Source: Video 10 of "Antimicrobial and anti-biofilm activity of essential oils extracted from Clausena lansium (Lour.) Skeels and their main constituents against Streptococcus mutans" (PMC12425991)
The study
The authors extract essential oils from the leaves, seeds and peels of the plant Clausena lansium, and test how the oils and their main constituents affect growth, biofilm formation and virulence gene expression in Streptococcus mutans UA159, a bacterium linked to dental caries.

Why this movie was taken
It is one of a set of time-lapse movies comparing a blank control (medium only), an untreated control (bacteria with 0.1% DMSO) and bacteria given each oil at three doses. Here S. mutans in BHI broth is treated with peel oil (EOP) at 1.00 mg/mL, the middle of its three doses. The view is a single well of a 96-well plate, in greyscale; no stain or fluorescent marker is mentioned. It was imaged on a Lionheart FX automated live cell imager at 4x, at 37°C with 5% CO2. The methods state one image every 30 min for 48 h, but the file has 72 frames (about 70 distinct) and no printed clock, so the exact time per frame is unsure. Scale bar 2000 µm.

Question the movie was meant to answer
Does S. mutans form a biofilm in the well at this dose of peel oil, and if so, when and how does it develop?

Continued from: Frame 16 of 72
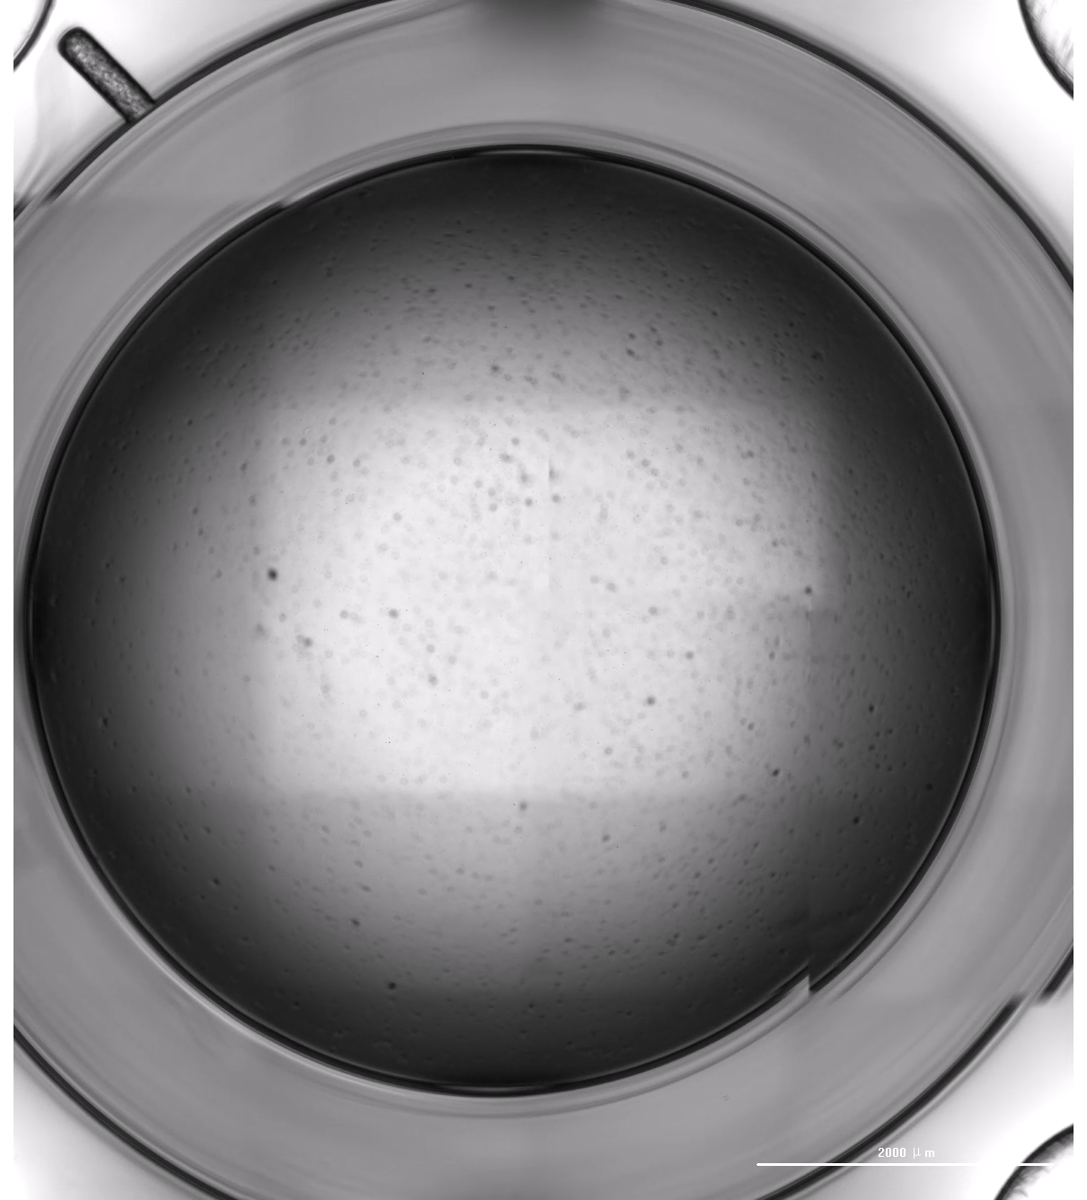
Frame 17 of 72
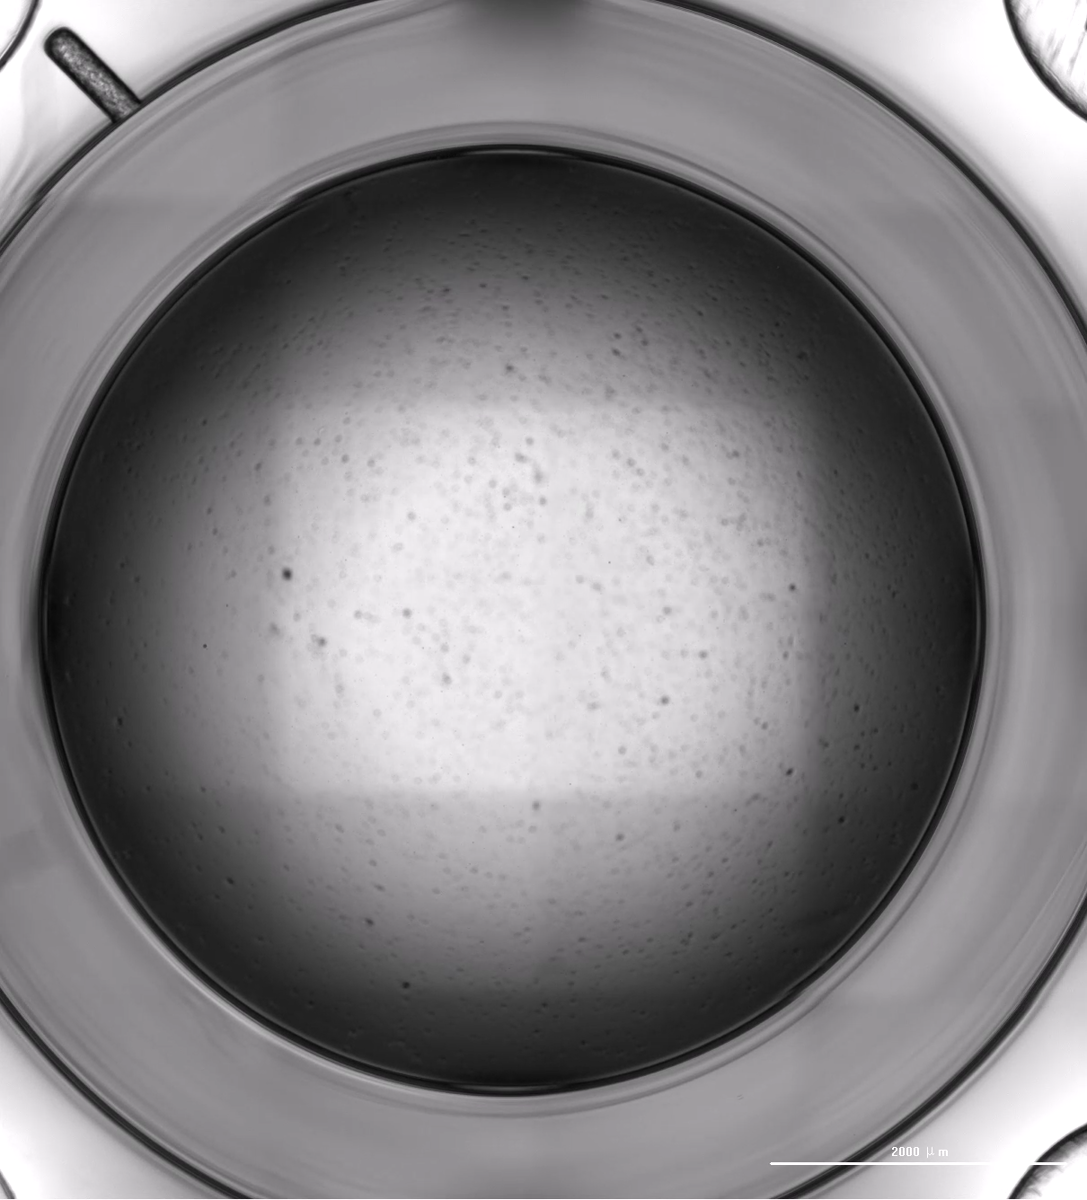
*S. mutans* shows no visible step toward a connected biofilm over this single interval, about eight to ten hours in. The faint bodies and the larger ones keep the same neighbours, and none clearly join. The darkest body and the small one beside it darken very slightly, consistent with the slow growth seen over longer spans. The well centre also stays free of any mat or general haze; the closing-up of the well's two halves and the smoother edge come from tile joining.

The bodies are not visibly lost either, so if they are attached microcolonies, the oil is not stripping them from the surface on this timescale. A few tiny sharp specks do come and go, as loose particles in the broth would. Half an hour is too short to separate slow growth from arrest in the faint bodies, so the test for them remains whether they widen and merge over several hours.

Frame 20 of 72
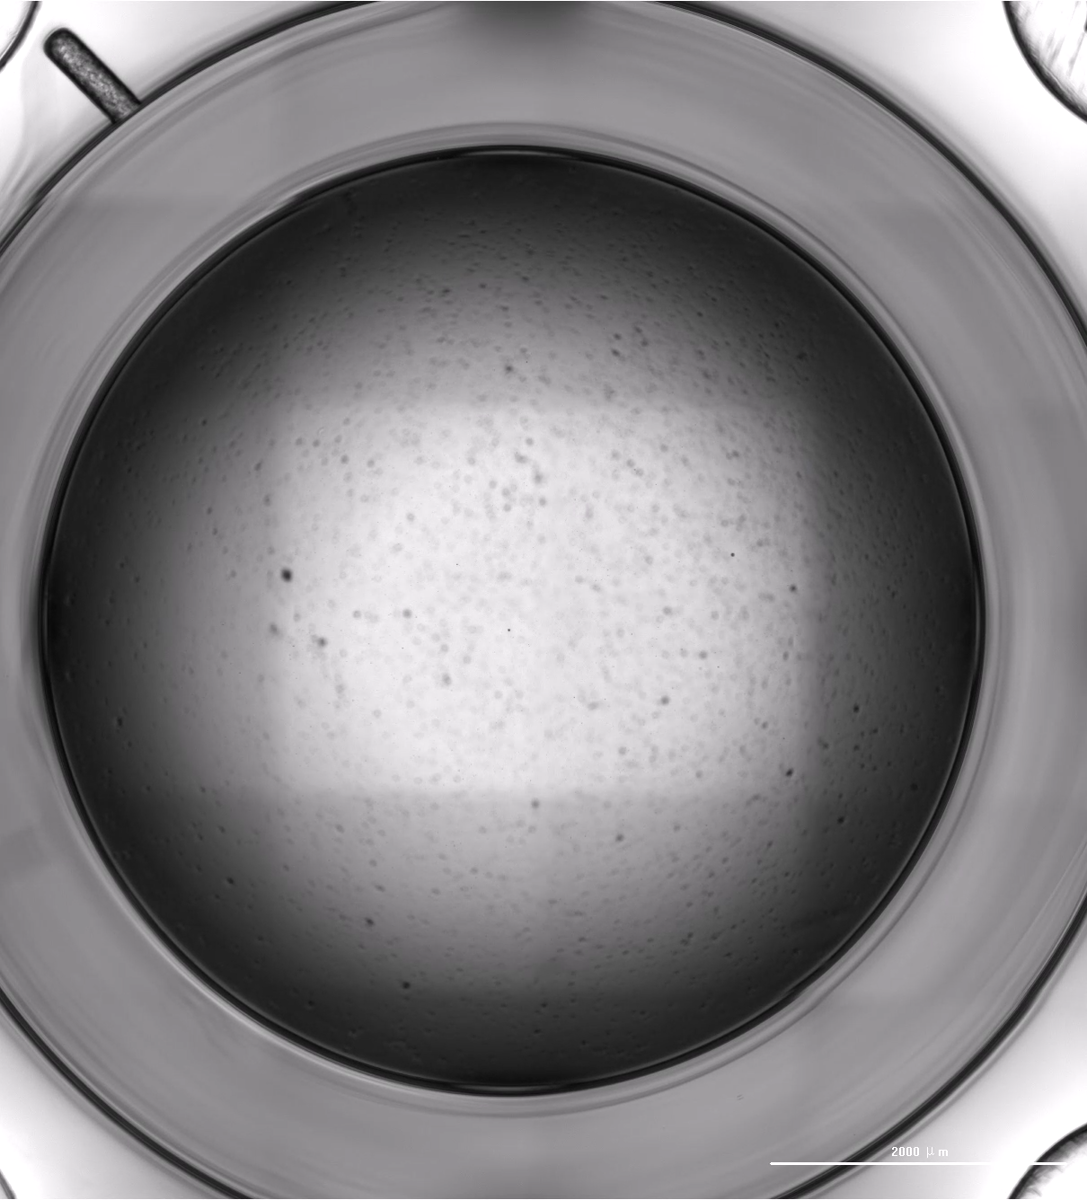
*S. mutans* still has no connected biofilm about nine to thirteen hours in, but growth at its few compact founders continues slowly. The darkest body widens from about 85 to 93 µm and darkens, and the two small dark bodies beside it and the one across the floor also gain. The faint specks keep the same neighbours, none clearly join, and the broth between them shows no mat or general haze. The brief break in the well near its edge was tile joining.

The contrast between these two classes now carries weight. Since frame 13, healthy cells would have had time for about two doublings (1.8 h each in plain BHI, PMC8264796). The darkest body has widened by nearly a third, roughly one doubling in volume if compact, so it grows at perhaps half the normal pace. The faint specks have multiplied a little in number but not swollen, so active growth in most of them looks unlikely; stalled clumps or non-living material remain possible. Daughter cells released into the broth would leave colony size unchanged, but the untreated well shows how plainly that would cloud it. The few tiny sharp specks that come and go are probably loose particles.

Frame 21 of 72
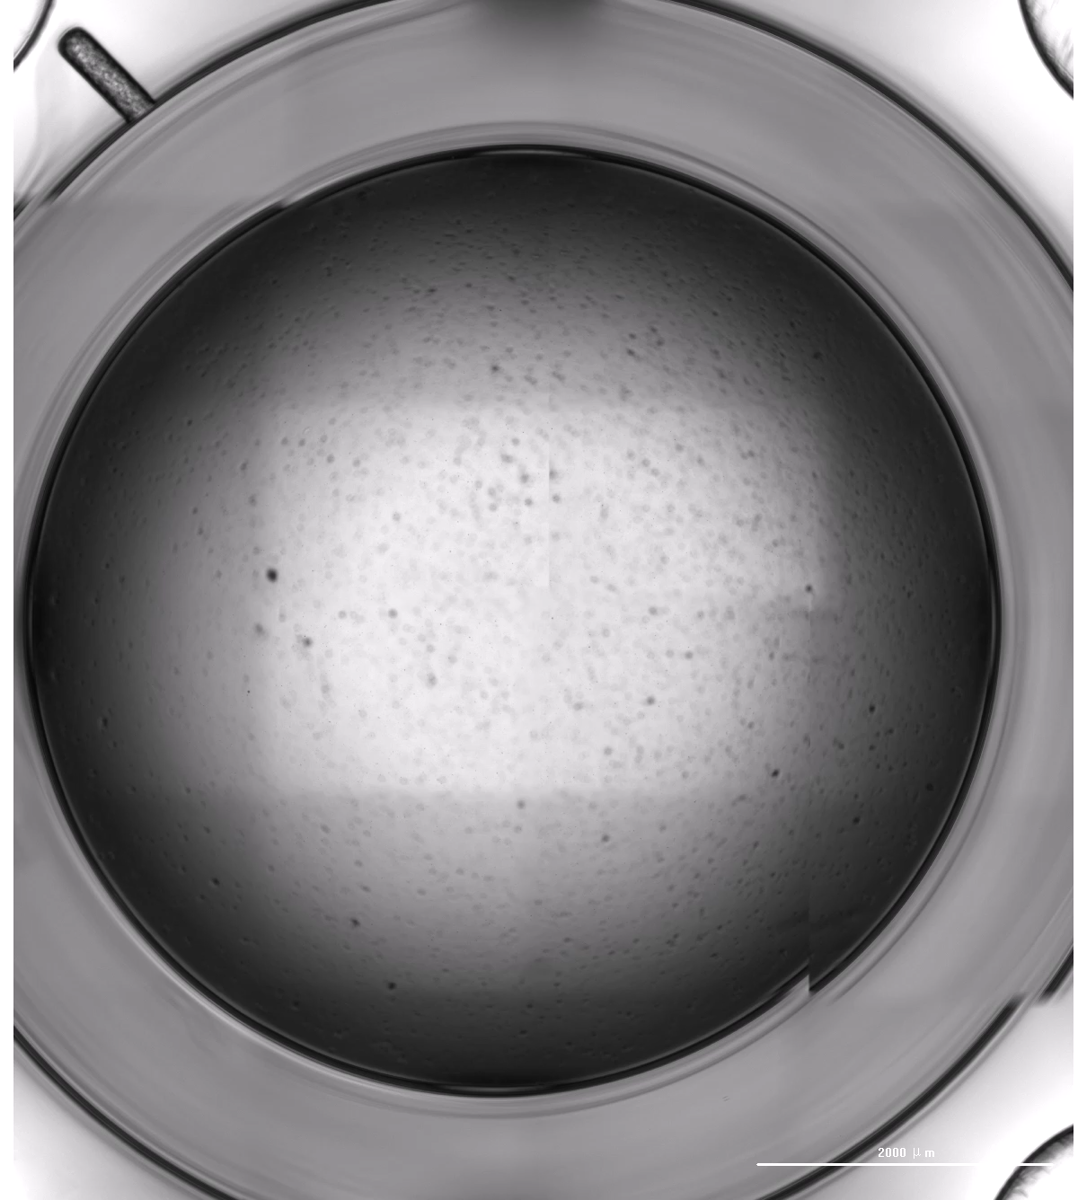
*S. mutans* shows no visible step toward a connected biofilm over this single interval, about ten to fourteen hours in. The faint and larger bodies keep the same neighbours without clear widening or joining, and no mat or haze forms between them. The breaks in the well's edge and the offset across its centre are tile joining.

Two tiny sharp specks near the centre disappear and another turns up toward the side, while the blurred bodies stay put. That contrast suggests that many of the faint, persistent bodies lie at a different depth from the sharp, mobile particles, perhaps at the broth surface. Their absence from blank broth and from the well with twice the oil argues against plain condensation or undissolved oil, so their nature stays open. The few compact dark bodies belong to another class: they have darkened in place over many frames, and half an hour without a measurable change does not alter that reading.

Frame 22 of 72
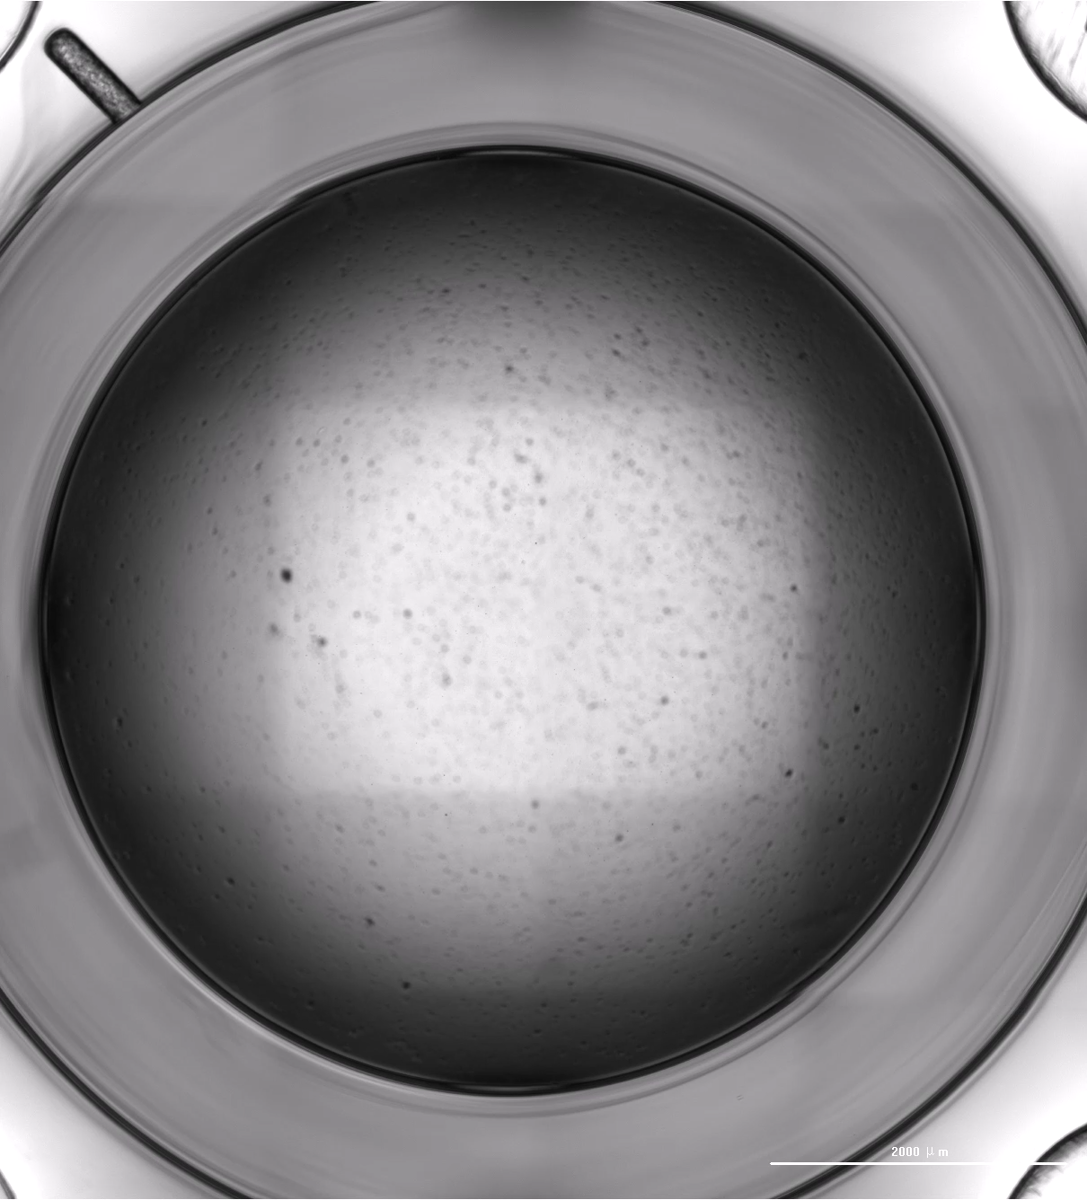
*S. mutans* takes no visible step toward a connected biofilm over this single interval, about ten to fourteen hours in. The larger and faint bodies keep the same neighbours without clear widening or joining, and the broth between them shows no mat or haze. The well's outline and bright centre have only been rejoined more cleanly by the tiling.

That cleaner join shows that the bodies near the wall are drawn out along its curve around much of the well, while central ones stay round. Chains or colonies on the floor would have no obvious reason to follow the wall. Objects seen through a curved broth surface would be distorted in this way, and slanted light could contribute, so some of the faint bodies may lie above the floor. Condensation should then also form over blank broth, yet that well shows almost none, so what they are remains open. The compact dark bodies, which have grown in place, are the better guide to the bacteria: a few founders divide slowly while most cells are held back.

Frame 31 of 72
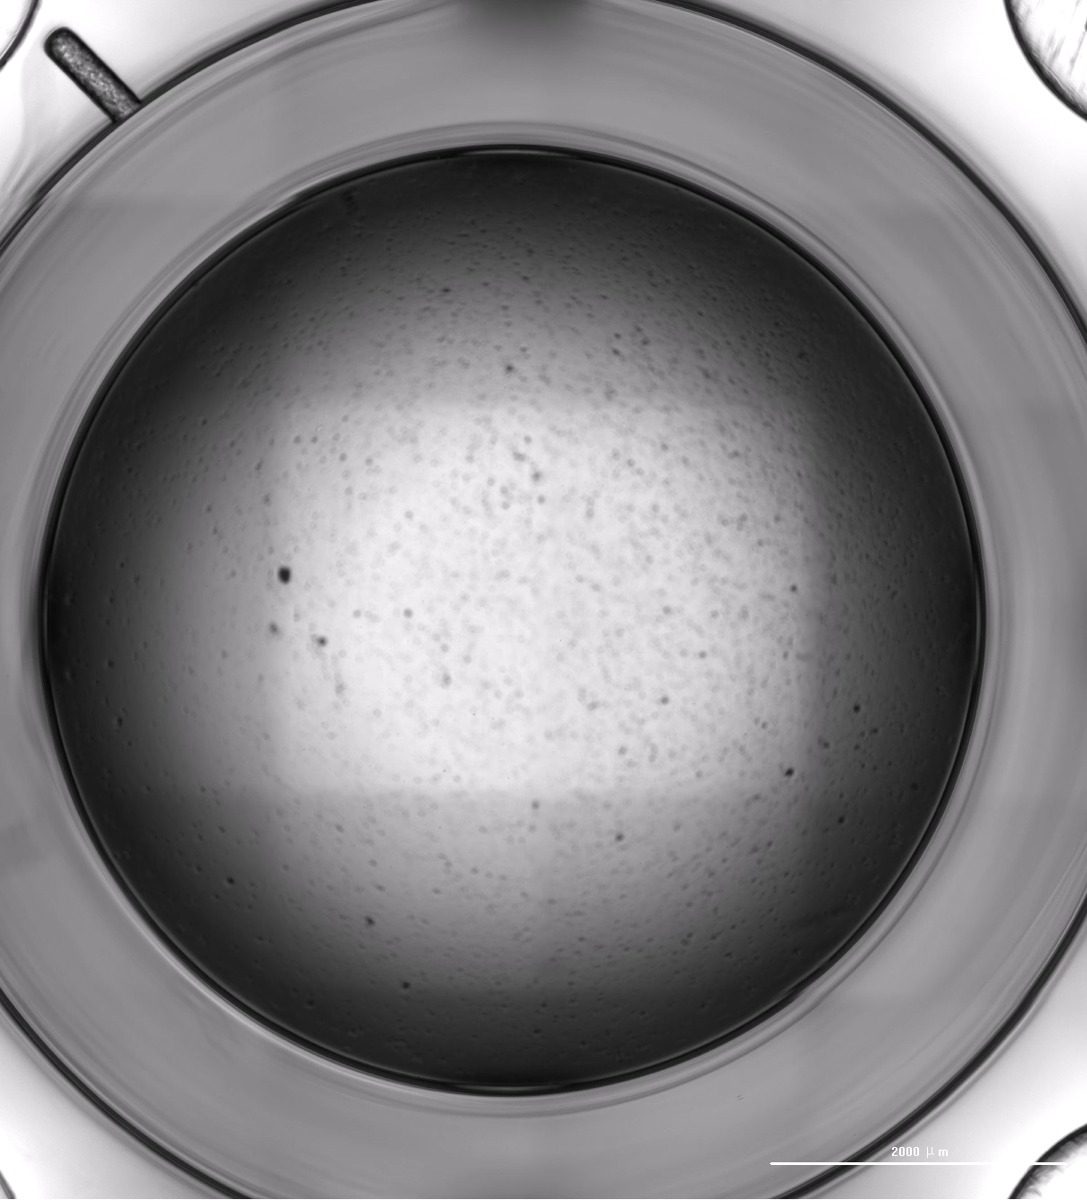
*S. mutans* still has no connected biofilm about 15 to 20 hours in, even though this interval covers some four to six hours, but its few compact founders keep growing slowly. The darkest body widens by about a fifth, to roughly 115 to 120 µm, and the dark bodies beside it and across the floor each widen by about a tenth. Healthy cells would have doubled two or three times; a compact body widening by a fifth has gained less than one doubling, so the oil probably still slows even these survivors.

The faint bodies mostly keep their places without joining, and no mat spreads between them. Their number levels off after a long rise, from about 750 to 825, and the mottling becomes slightly stronger, more so on one side of the centre. Sparse, nearly stalled clumps would do this, though non-living material cannot be excluded. A faint dark mark beside the wall, already present earlier, becomes more distinct.

The untreated well has been opaque for many hours, and the well at half this oil dose is by now covered in colonies, so the absence of a mat here fits dose-dependent inhibition.

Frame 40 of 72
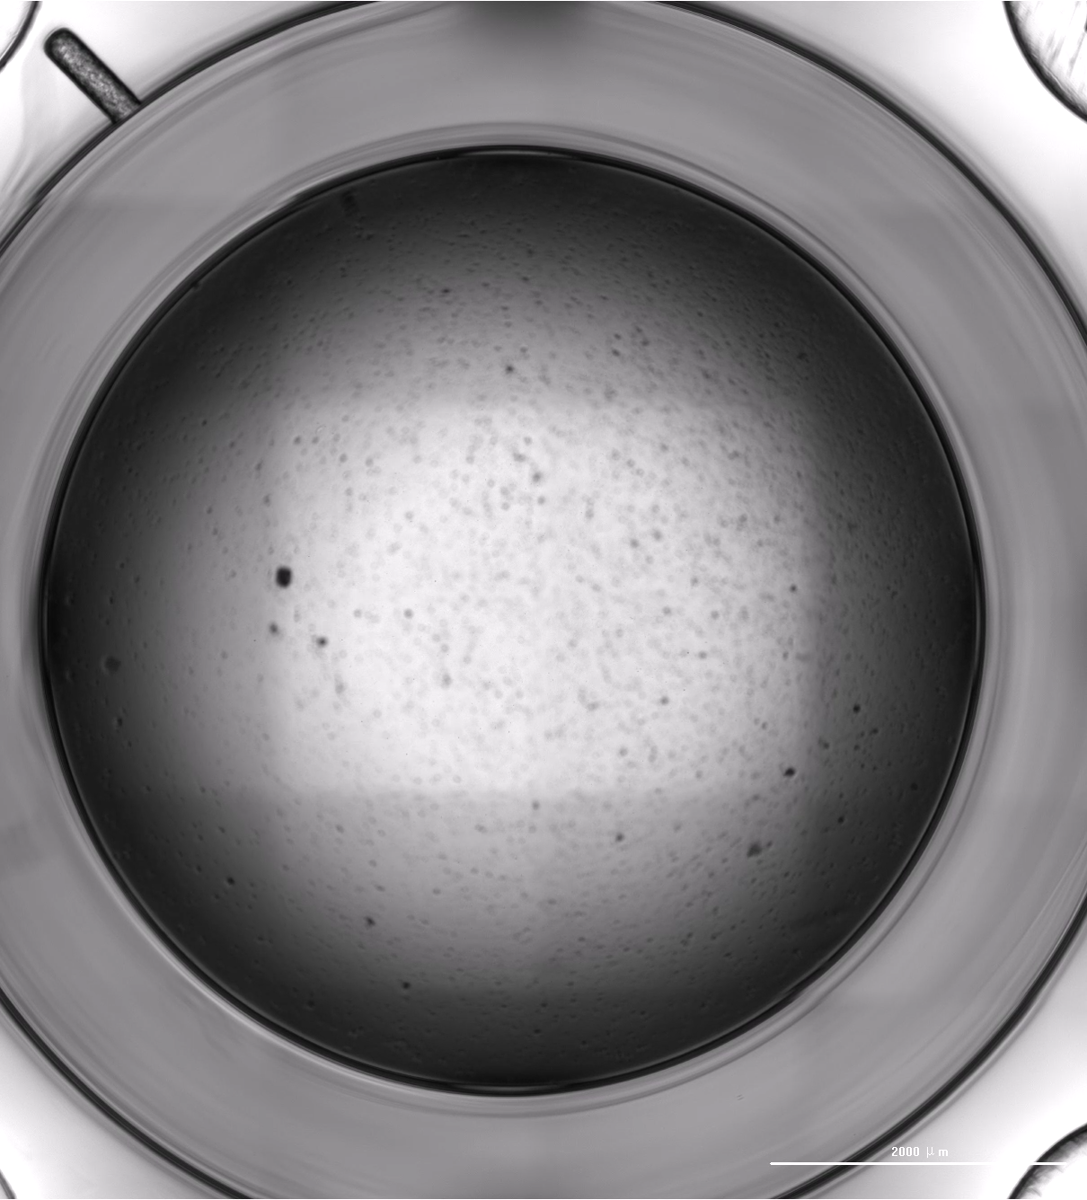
*S. mutans* still has no connected biofilm about 20 to 27 hours in, but more of its founders are now enlarging while most small bodies stay unchanged. The darkest body keeps widening, and two broader, paler patches develop: one expands steadily from about frame 34 around a tiny older speck near the wall, the other where little was visible before. The mottling between them neither spreads nor joins.

These are probably colonies founded by a few cells that survived or adapted to the oil, perhaps as volatile components were lost. The darkest body widens by roughly a quarter, to about 150 µm, about one doubling in volume if it is compact, over some five to six hours; that is slow for healthy cells. Its squarer outline does not fit a droplet, which surface tension would round. The new patches go from barely detectable to roughly 100 µm in fewer frames, so they seem to grow faster or flatter. The well with twice the oil shows no such bodies, so crystallising oil is unlikely; a contaminant remains possible.

